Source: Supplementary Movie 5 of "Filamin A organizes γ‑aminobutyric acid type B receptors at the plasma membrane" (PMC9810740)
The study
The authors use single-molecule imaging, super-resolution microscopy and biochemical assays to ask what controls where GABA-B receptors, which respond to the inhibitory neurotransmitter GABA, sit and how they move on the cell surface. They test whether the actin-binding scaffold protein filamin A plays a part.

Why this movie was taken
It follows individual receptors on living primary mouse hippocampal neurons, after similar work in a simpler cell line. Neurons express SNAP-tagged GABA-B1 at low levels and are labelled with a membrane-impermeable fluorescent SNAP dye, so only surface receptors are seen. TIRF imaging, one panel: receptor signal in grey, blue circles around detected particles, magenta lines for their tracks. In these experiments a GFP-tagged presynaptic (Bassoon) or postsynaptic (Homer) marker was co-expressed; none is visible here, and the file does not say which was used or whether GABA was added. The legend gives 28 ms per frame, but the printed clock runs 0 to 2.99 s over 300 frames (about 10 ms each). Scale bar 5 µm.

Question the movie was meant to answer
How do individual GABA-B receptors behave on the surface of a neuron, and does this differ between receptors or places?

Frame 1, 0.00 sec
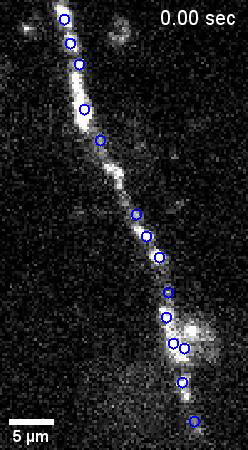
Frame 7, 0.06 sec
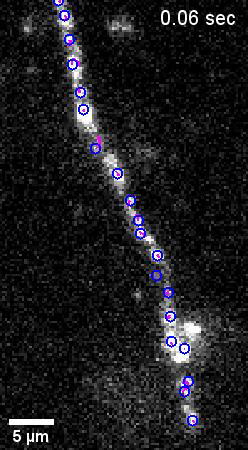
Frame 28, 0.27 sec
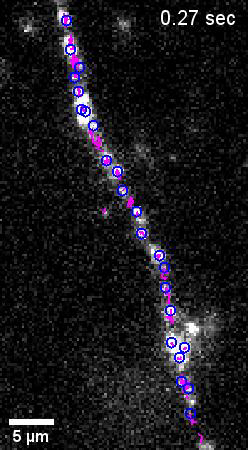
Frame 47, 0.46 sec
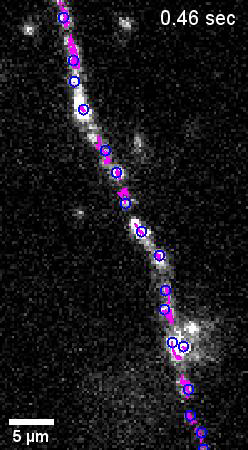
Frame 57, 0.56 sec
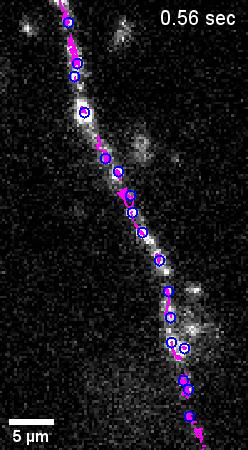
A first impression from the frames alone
The two most immobile receptor positions sit across the neurite, one of them off its axis toward the diffuse patch. Seen: the fixed pair is about 1.3-1.5 µm apart by the printed bar, and the line joining them runs nearly perpendicular to the neurite. One lies on the neurite line; the other is displaced toward the diffuse patch. Both stay bright and in place while most of the neurite dims. The notes report the fixation but not this geometry. Receptors trapped at random along a thin tube should usually lie along it. Inference: the pair may mark the two sides of a side-branch or spine base, a varicosity edge, or a contact with another process, where actin scaffolds could be denser. Continued brightness would need several fluorophores or receptor exchange at each spot.

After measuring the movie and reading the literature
Two stuck receptors at one marked presynaptic swelling
At one of the two marked presynaptic swellings on this axon, the two most persistent GABA-B receptor positions lie obliquely side by side about 0.6 µm apart; the paper's figure already shows the same spots at a Bassoon-labelled site, and the other marked swelling has no such lasting pair.

What this cannot show comes first. There is one pair, at one site, in one cell. The test for a rule, looking at the other marked swelling on the same axon, came out against it: two circles are present together there in 12 of 300 frames, compared with 285 of 300 here. Branch, actin and filamin A explanations cannot be tested, because no such image of this cell exists.

The positions themselves are real. They are circled in 283 and 297 of 300 frames, more than any other place, and the right one lies about 3 camera pixels off the axis, where circles elsewhere scatter by 1. Several details change. The line joining them is oblique, 50-56 degrees to the axis. That is rare along the thin shaft (1.1% of 899 similarly spaced pairs; 1 of 87 after thinning). A third, on-axis spot is present early, and the left track leads to it. The pair dims with time, though less than the neurite. The printed scale bar implies 277 nm per camera pixel, against about 114 nm in Movie 1, so the spacing is about 0.6 µm, as Fig. 5a's own bar gives.

Fig. 5a decides what the place is. By its bends, swellings and patch it is this very neurite, shown with Bassoon-GFP, and an arrow marks this spot as a presynaptic site. Without overlay, the two receptor spots are separate and sit at the left and right edges of the GFP swelling. My late Gaussian fits alone would not have proved two spots.

The best reading is ordinary: receptors immobile at a presynaptic swelling, as the paper quantifies (33% immobile), arranged by chance where the axon is broad enough to resolve them side by side. The presynaptic site is seen; the role of width is inferred. The other swelling is also broad yet has no lasting pair, so width only permits the arrangement. A GFP-positive dot beside the axon, near which a circle appears in frames 239-245, leaves a small side bouton or branch possible.

The nearest independent work tracked GABA-B receptors slowing at presynaptic terminals (PMC4987283). For mGluR4, nanodomains showed no average edge preference (PMC7159906). What is left as new is only an unremarked arrangement at one site, plus a probable scale-bar error. Fig. 2, opened last, shows filamin A colocalization in fixed neurons but nothing about arrangement inside boutons.

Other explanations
(a) Receptors held specifically on opposite flanks of the active zone. For: one on each side of the GFP maximum at this site. Against: 1 of 2 marked swellings, a third on-axis spot early, diffraction-limited marker; a random 2D direction reaches 50 degrees or more in about 44% of cases (inference). 0.07.
(b) Side branch, small side bouton or contact. For: a GFP-positive dot lies beside the axon at the patch, R is displaced toward it, and a circle appears near it at (184,329) in frames 239-245 (my first version wrongly said none). Against: the GFP swelling lies on the shaft between L and R. No membrane image, so not excluded. 0.2.
(c) One broad patch split by the detector. For: strict-mask late fits cannot separate two spots. Against: two maxima in overlay-free Fig. 5a. 0.03.
(d) Dendritic spine base. Against: Bassoon-labelled swelling. 0.03.
(e) R is dye or debris on glass. For: fixed off-neurite spots exist, one as steady as the pair. Against: R touches the GFP swelling. 0.05.

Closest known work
PMC9810740 (source, opened): nearest of all; same cell and spots printed, presynaptic immobility quantified. Left as new: only the unremarked arrangement at one site.
PMC4987283 (opened in passages): quantum-dot tracking of GABA-B R1aR2 at synaptophysin-GFP terminals of hippocampal axons; receptors arrive by diffusion and slow there. Same trapping; no cross-axis arrangement in the passages read.
PMC7159906 (opened in passages): dSTORM of mGluR4 with Bassoon; several nanodomains per active zone, some with peripheral preference, no average centre-edge gradient. Other receptor, fixed tissue.
PMC8062527 (opened in passages): dSTORM of GABA-B2 clusters at calyx terminals; no live tracking.
PMC4559644 (abstract only): GABA-B1 at neocortical terminals.

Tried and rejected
Strict-mask Gaussian fits: centres hidden, uninformative late. Receptor-signal width as proof of a wide swelling: circular, so GFP width by eye was used. Same-geometry test at the other swelling: came out against a general rule. Could not be run: bleaching-step counts (saturation, overlay), membrane, actin or filamin image of this cell, quantitative figure-to-movie registration (figure file not in the sandbox; match made by eye). No duplicated frames. Literature searches gave no closer match.

